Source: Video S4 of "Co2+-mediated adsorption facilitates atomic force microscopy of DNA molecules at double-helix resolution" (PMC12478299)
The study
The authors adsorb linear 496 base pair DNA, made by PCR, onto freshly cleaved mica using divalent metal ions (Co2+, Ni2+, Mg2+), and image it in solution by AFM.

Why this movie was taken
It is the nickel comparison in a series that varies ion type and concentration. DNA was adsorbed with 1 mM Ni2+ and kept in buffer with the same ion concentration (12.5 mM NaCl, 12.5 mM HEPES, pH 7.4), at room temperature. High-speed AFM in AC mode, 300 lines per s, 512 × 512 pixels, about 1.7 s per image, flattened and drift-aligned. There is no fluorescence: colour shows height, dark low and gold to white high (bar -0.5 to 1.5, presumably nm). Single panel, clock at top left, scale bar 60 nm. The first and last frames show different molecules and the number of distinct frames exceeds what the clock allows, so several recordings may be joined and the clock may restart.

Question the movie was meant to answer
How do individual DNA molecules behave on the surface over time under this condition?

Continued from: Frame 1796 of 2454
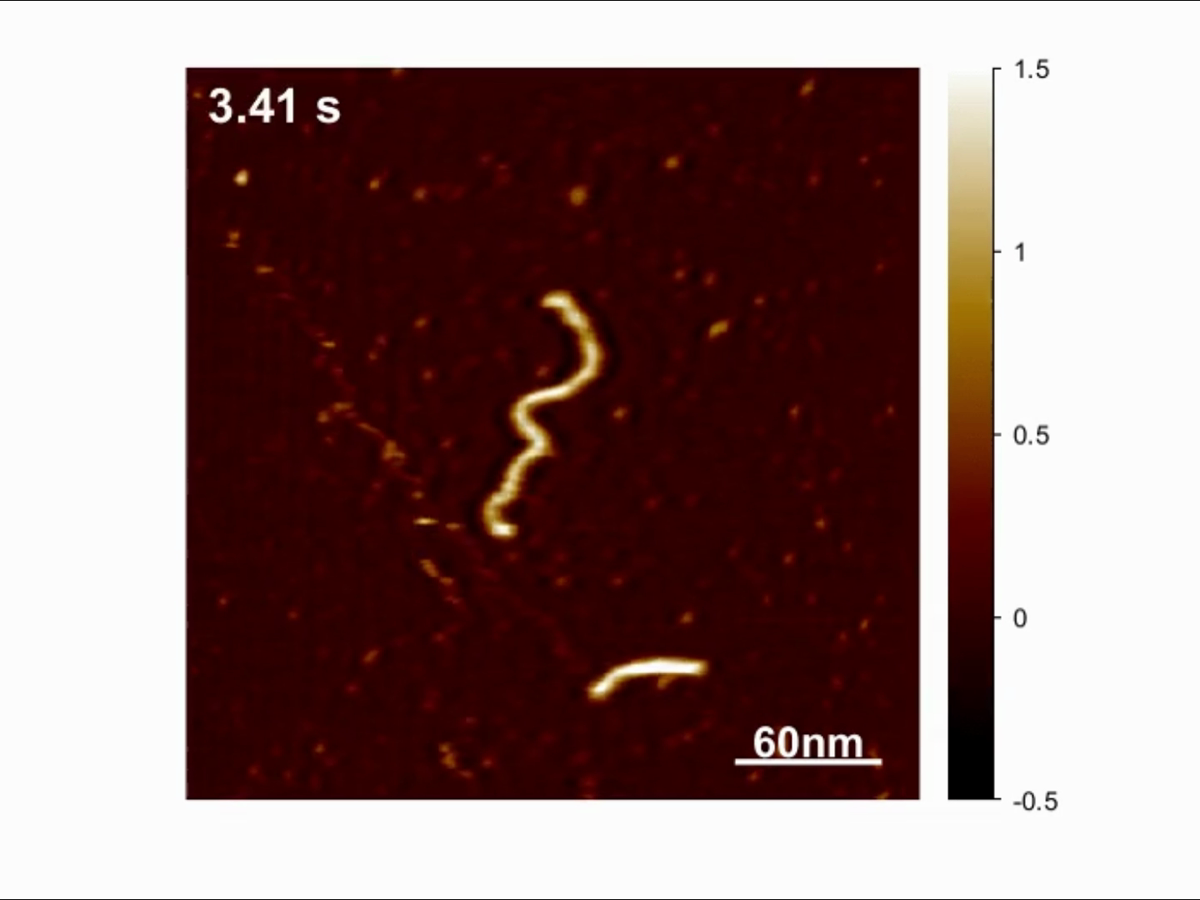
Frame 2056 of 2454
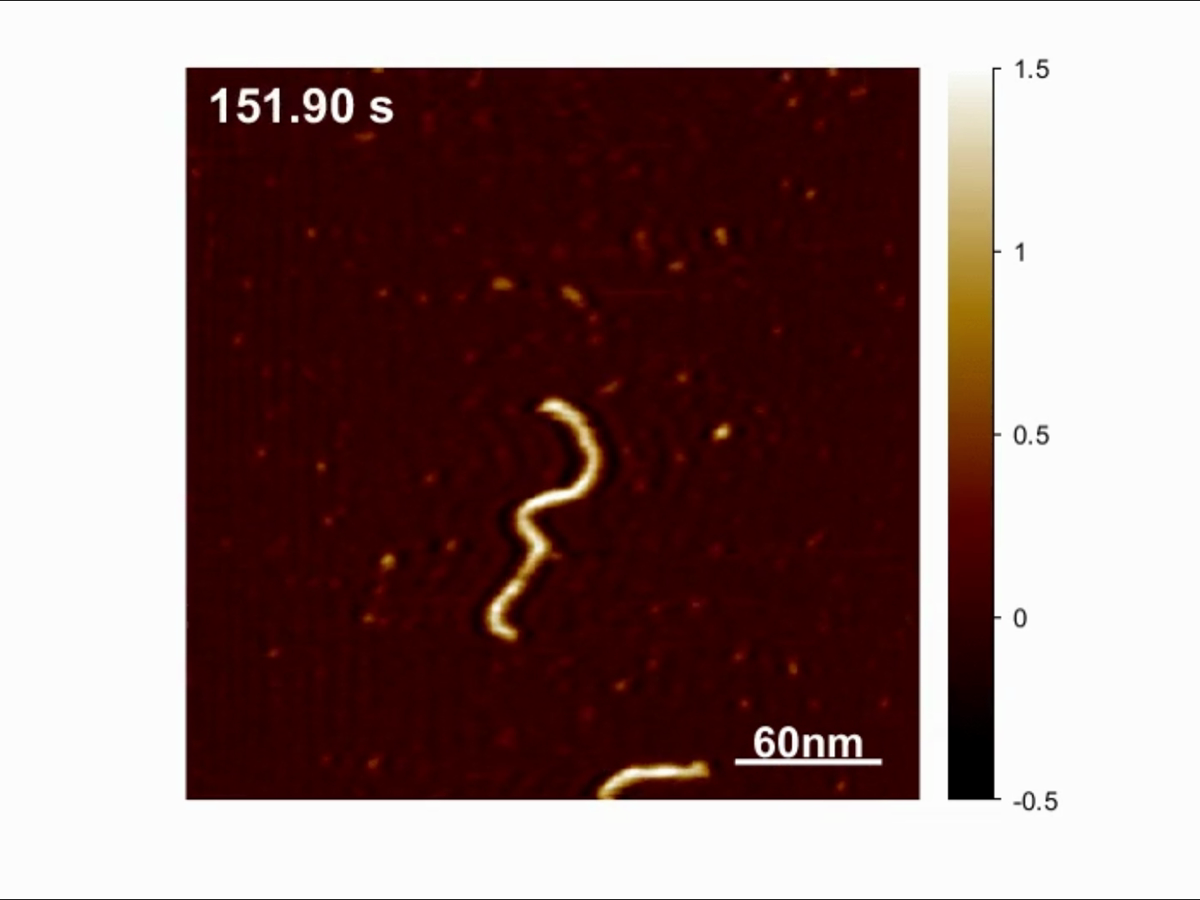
The main DNA duplex stays firmly gripped for about 150 s, the most stable long molecule in this movie so far. Its upper arc and sharp mid-molecule bends keep their course; it moves only with the rod and a nearby spot, so the shift is drift, not sliding. Many ion bridges probably hold it along its length.

Two places are looser. The last 10 nm or so of the upper end flicks back and forth: it is hooked sideways at 3 s, points nearly straight ahead at 32 to 35 s, and swings by some 30 degrees or more between neighbouring images several times afterward. Just below the central kink the strand turns jagged and thin at 102 to 126 s, then is nearly continuous again by 152 s. Local bridges probably let go and re-formed without freeing the rest. Because tip scanning alone did not remodel this molecule, motion in the earlier populations probably also needed weaker local binding or a higher tip force.

The diagonal trail is gone by 29 s and does not return, so its material was weakly held, and the tip may have swept it away. The rod keeps its bend and its full height apart from a brief dip that the main duplex shares, so nothing shows it unfolding.

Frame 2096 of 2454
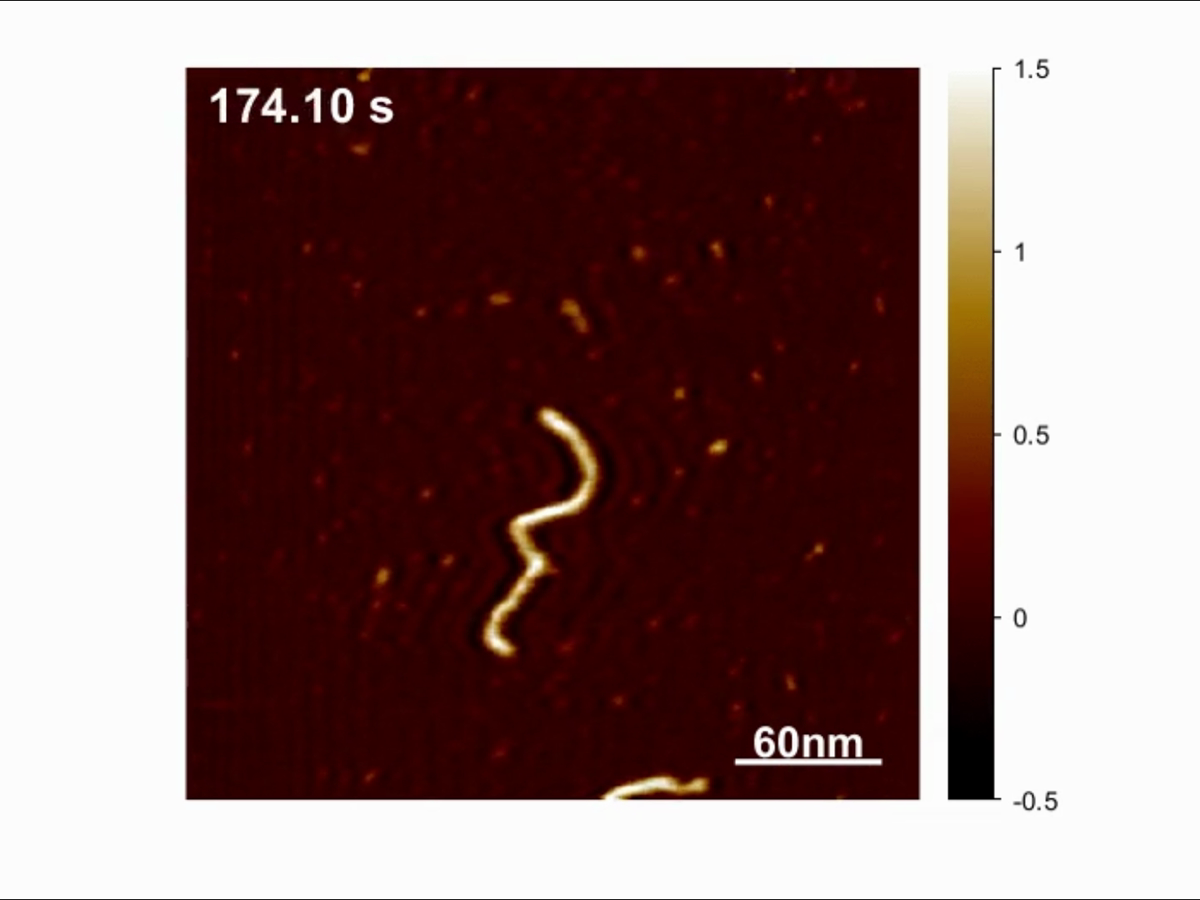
The main duplex keeps its grip, and in the last 22 s it still moves mostly at its upper end. The last roughly 10 nm, hooked sideways at 152 to 155 s, wavers, then lies in line with the arc from 165 s to the last image at 174 s, while the rest of the arc barely changes. Because the same end has flicked in and out repeatedly since the start, this is probably one more excursion of a loosely held end rather than a final relaxation. A free end needs only a few ion bridges to break before it can move, so thermal motion would suffice, although the tip could also nudge it.

The lower limb still varies in thickness, with a brief thin spot near its end at 162 s, but it never parts. Its weak grip therefore remains local, as before.

The rod's visible end narrows into a neck with a small terminal knob from about 162 s onward. A bundle starting to loosen there would fit, but it never unfolds, and drift is carrying the rest of the rod out of view, so its folded structure remains unproven.

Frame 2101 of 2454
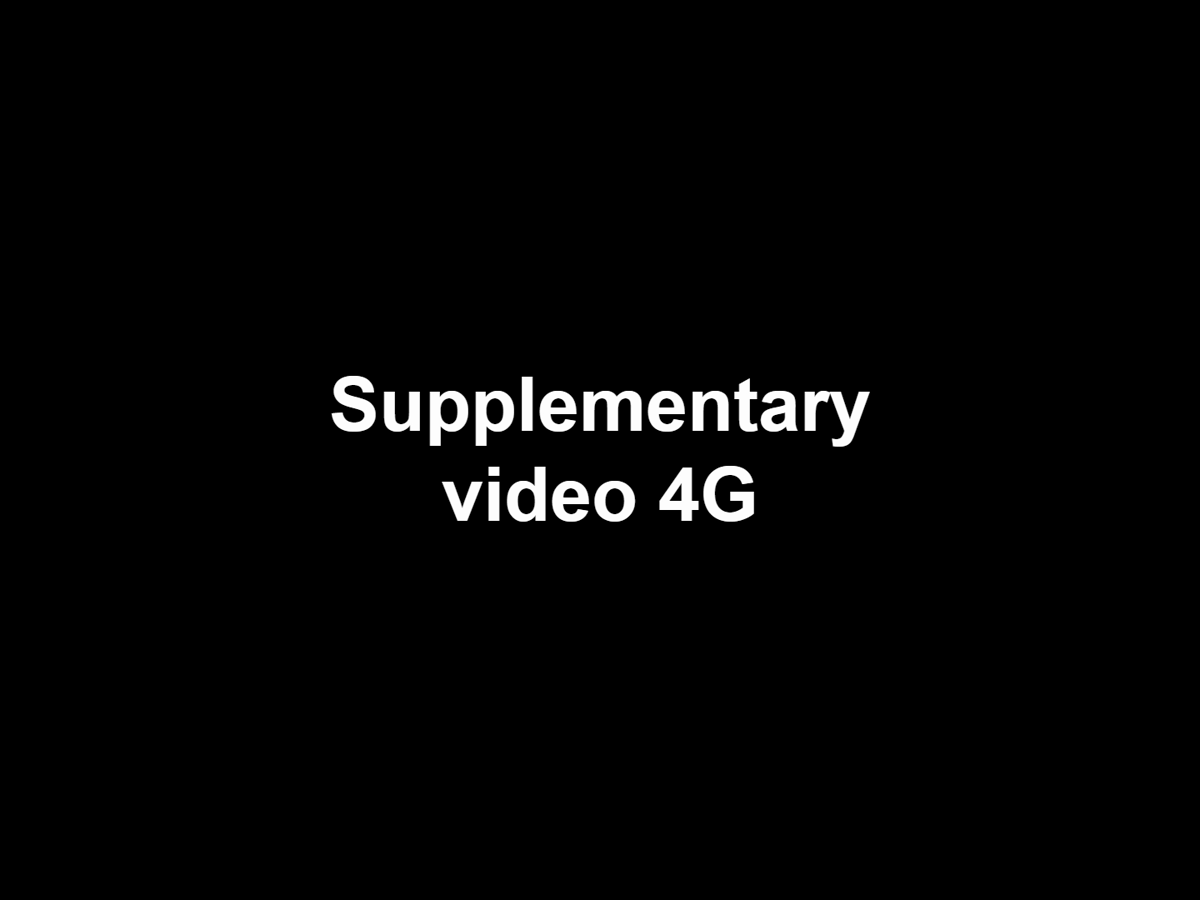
The DNA makes no readable change here: the sixth recording ends at about 174 s and a title card for video 4G follows, so the main duplex did not desorb. When last seen it was still traceable from end to end, with its upper end in line with the arc and its central kinks in place. The rod had nearly drifted out of view without unfolding, so whether it is folded duplex stays open.

This population widens the range of behaviour seen so far. One long molecule held its course for nearly three minutes under repeated scanning, with only its tip flicking, while in the first recording molecules changed a little and in the four between them they folded, curled or shifted much more. That spread could reflect chance differences in how many ion bridges each molecule holds, or differences in tip force or ion condition between recordings. With a single long molecule here, and a card that names no ion or concentration, these cannot be separated. Video 4G should bring new molecules.

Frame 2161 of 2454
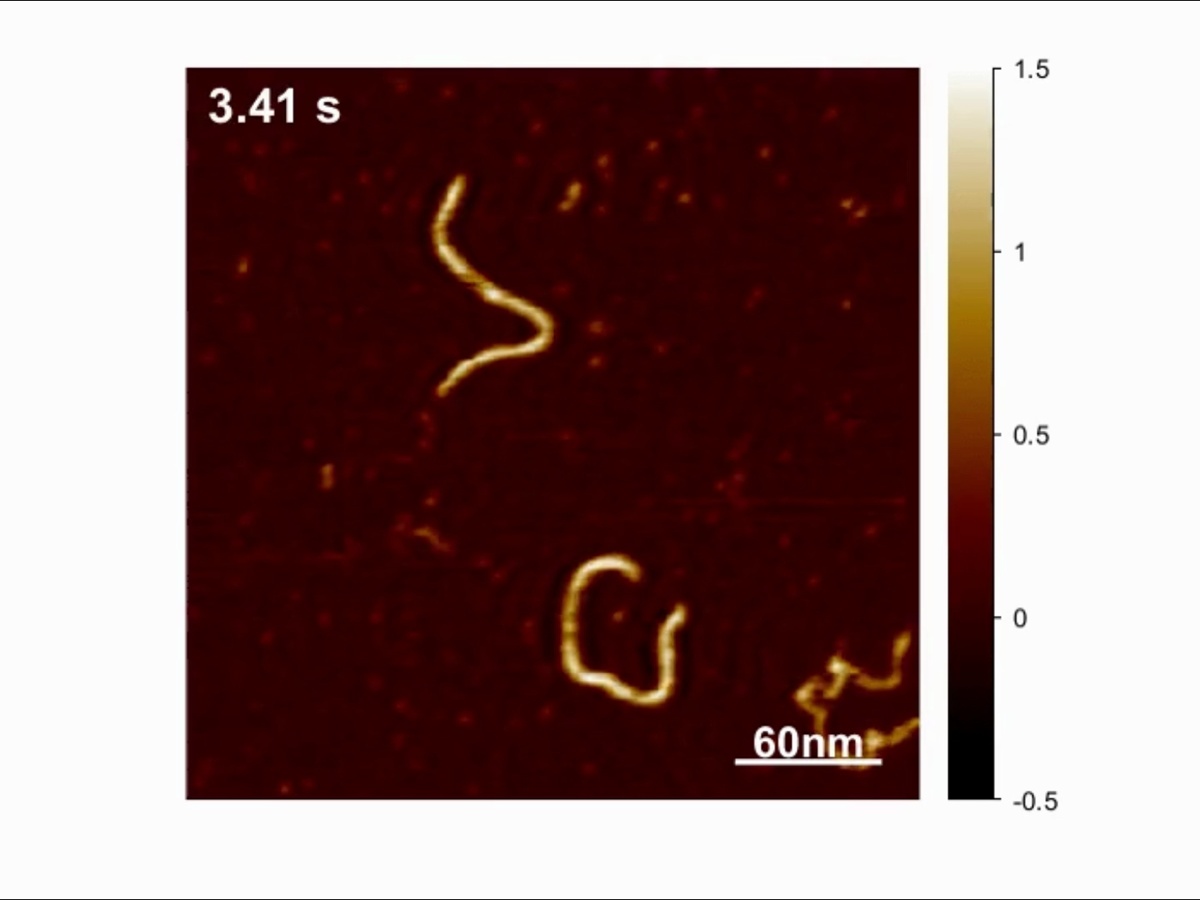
A seventh population opens at 3.41 s, and its two complete long DNA molecules are held firmly enough to trace smoothly from end to end, so ion bridges are probably spread along each. The upper one is a smooth zigzag of about 138 nm, and the C-shaped one below it is about 142 nm, with its ends some 20 nm apart. Two well-resolved strands with no knobs at nearly the same length match the main duplex of the sixth recording and the long strands of the first. This makes a common apparent length for one 496-base-pair molecule more likely than hidden folds, through scale error, smoothing or a shortened helix.

The upper duplex has one short notch near its middle, probably a few scan lines in which that segment slipped.

The DNA at the lower right differs: it is lower, jagged and sharply kinked. It could be loosely held duplex or partly single-stranded DNA; whether it smooths out later would help separate these.

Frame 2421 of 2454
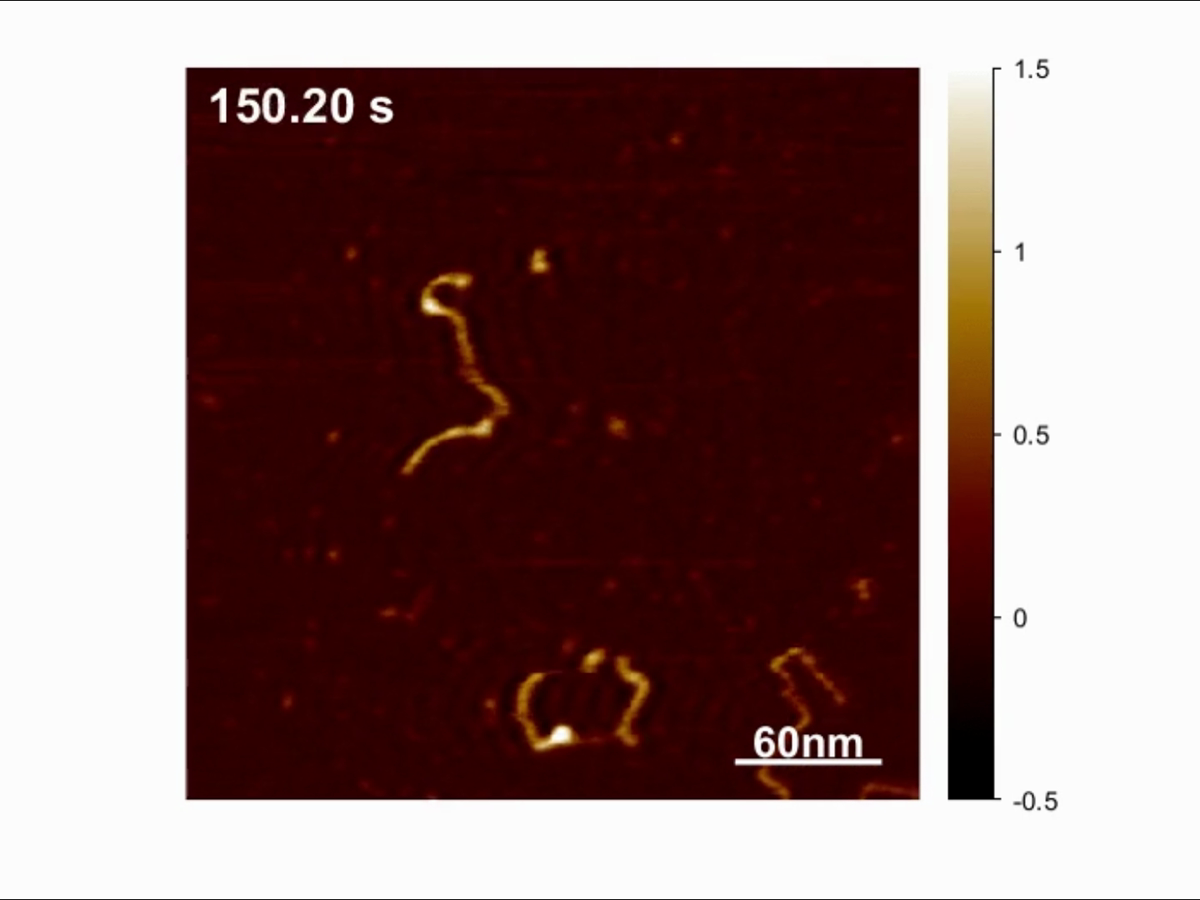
Both long duplexes stay on the mica, but their grip loosens after a quiet start, so a smooth outline at 3 s did not predict lasting hold. The C-shaped molecule keeps its course to 82 s. By 89 s its left arm has bent inward, by 94 s its base has crumpled, and by 106 s part of the base is a tall knob that persists while the arms reopen. At 150 s low, faint lines about 20 nm long replace part of the base and part of the upper arm. These could be mobile duplex, stretched single strand or scan streaks, and breakage is possible.

The upper duplex first slips near the middle of its upper limb at 60 to 65 s. Its upper end is jagged by 72 s, shortens into a thick, taller stub from about 106 s and then curls into a hook. It still traces to about 130 nm, so this is bending rather than loss. Ion bridges probably fail at an end or a bend and re-form in new places, though tip pushing could drive this.

The lower-right DNA stays low and jagged throughout while refolding, which is compatible with single-stranded DNA or a loosely held duplex.

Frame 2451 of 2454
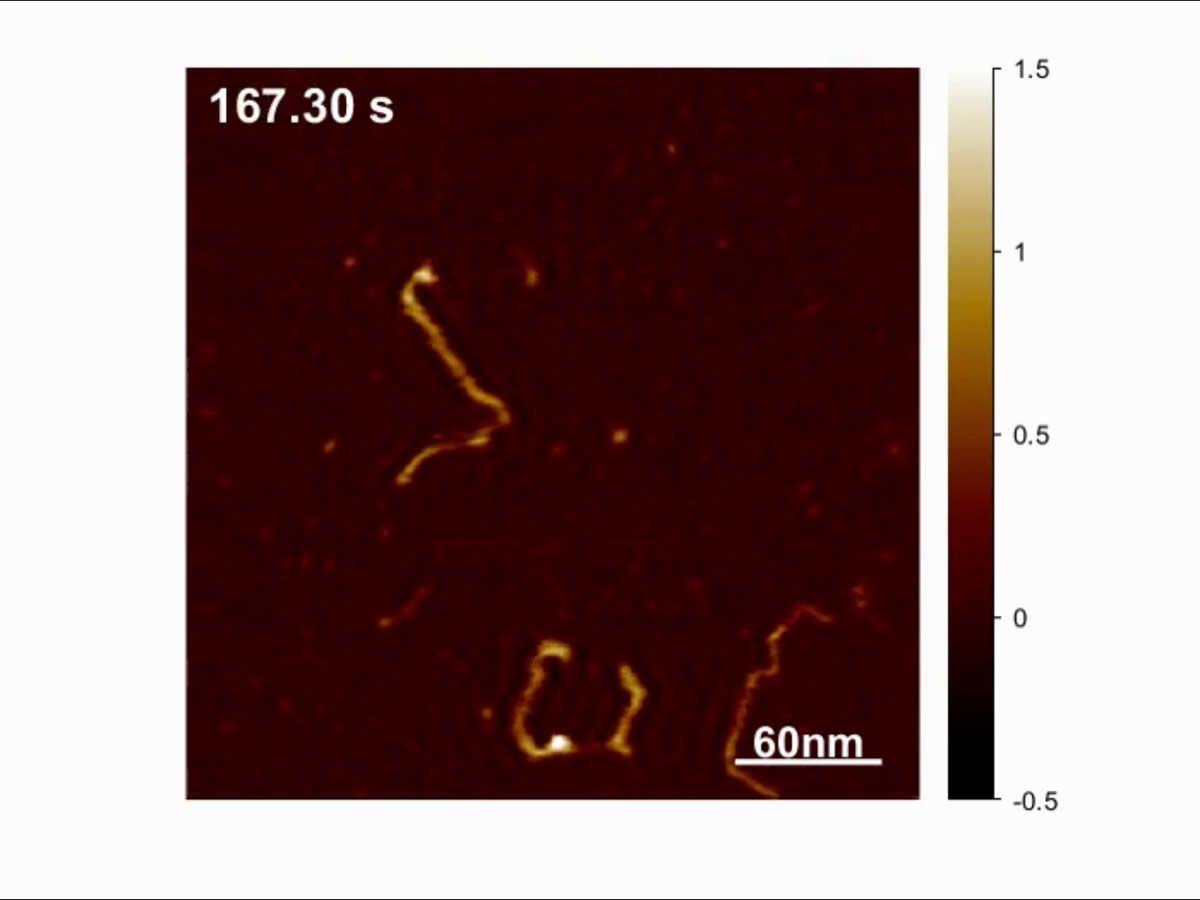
The DNA stays bound, but its flexible parts keep rearranging. The upper duplex unwinds most of its hook: the neighbouring stretch turns jagged by 159 s, then settles as a straight limb of about 50 nm from 162 s. Local bridges probably released, let bending strain relax and re-formed, though the tip could have helped. The C-shaped molecule's upper gap closes by 154 s into a hooked arm, so that DNA was mobile, not cut. Its basal knob persists, and the faint link beside it is still about 20 nm long.

The low lower-right DNA unfolds by 154 s and can be traced for over 100 nm at 167 s. Its lower part now runs smoothly, as a bound duplex might, but its low height, about two thirds of the neighbouring duplexes, and sharp upper kinks still favour single strand.

Across seven populations, long DNA is mostly retained while ends, bends and weak stretches move: a partial, reversible grip, probably from divalent-ion bridges, with tip influence and ion condition unresolved.

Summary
DNA and mica are both negatively charged, so divalent ions, probably Ni2+ here, draw them together. Each bridge is weak, so a segment's hold probably depends on how many form at once. The file joins seven recordings, 4A to 4G, each with new molecules and a restarted clock.

In 4A, long duplexes mostly kept their course among tall particles. In 4B, a branched object came apart at 32–38 s, one strand swung about 85 nm at 51–55 s, and an end collapsed into a knob at 154 s. In 4C, a chain split at 27–31 s and a V-shaped molecule folded at 104–108 s. In 4D, a tufted end opened by 5 s, while a crest knob formed at 79–82 s and persisted. In 4E, one end curled and reopened through 87 s, and an apex knob formed at 107 s and opened by 137 s. In 4F, one duplex held its course to 174 s with only its tip flicking and one stretch thinning. In 4G, two smooth duplexes were quiet at first, then one hooked and partly straightened while the other's base became a knob by 106 s.

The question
Partly answered. Individual long molecules mostly stay on the surface for two to three minutes, but most are not fixed: ends, bends and weak stretches fold, slip and often recover, while other stretches hold. Loosening and recovery show at frames 1131–1391 (tufted end, moving low gaps), 1676–1726 (apex knob) and 2421–2451 (hook, upper gap). Frames 1796–2096 show a stable molecule, so behaviour varies widely. No complete long molecule was clearly seen to desorb and stay off, although visible length was sometimes lost. In other work too, DNA on Ni2+-treated mica resisted complete release and dangled instead (PMC8399889).

The movie cannot separate thermal motion from tip pushing, and one line drawn along the scan at 167 s in 4C suggests the tip moved at least one loose end. Nor can it assign the behaviour to 1 mM nickel, because no ion is printed. The companion files S1 to S3, also unlabelled, give no easy contrast: the correlation between images about 88 s apart runs from 0.41 to 0.81 for 4B–4G and from 0.35 to 0.81 there.

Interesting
First, tall knobs appeared beside low, faint links in 4B, 4C (last image only), 4D and 4G. In 4B and 4D the link is slightly tilted and present in every image, so it is probably a real tether. A bend may have collapsed while neighbouring duplex melted, stretched or became mobile; that cause is a guess. In 4D the low gap moved along the molecule before settling 75–85 nm from one end, which argues against one fixed weak site. Varying tip force and ligating nicks beforehand would test for tip damage.

Second, some knobs opened within about 30 s, as in 4E, while others lasted about 90 s to the end of a recording. Ions may crosslink the tighter folds; confidence is low, since particles could look similar. Swapping Ni2+ for Mg2+, or adding EDTA at low force, would show whether knobs open before the DNA leaves.

Third, complete-looking molecules traced to about 130–144 nm, not 170 nm. Isolated strands in S1 to S3 also have median lengths of 138–140 nm, so the shortfall is not special to this movie. Scale error, smoothing or a helix shortened in all these preparations remain possible. Imaging several DNA lengths on a calibrated scanner would separate a constant loss at ends from a changed rise per base pair.

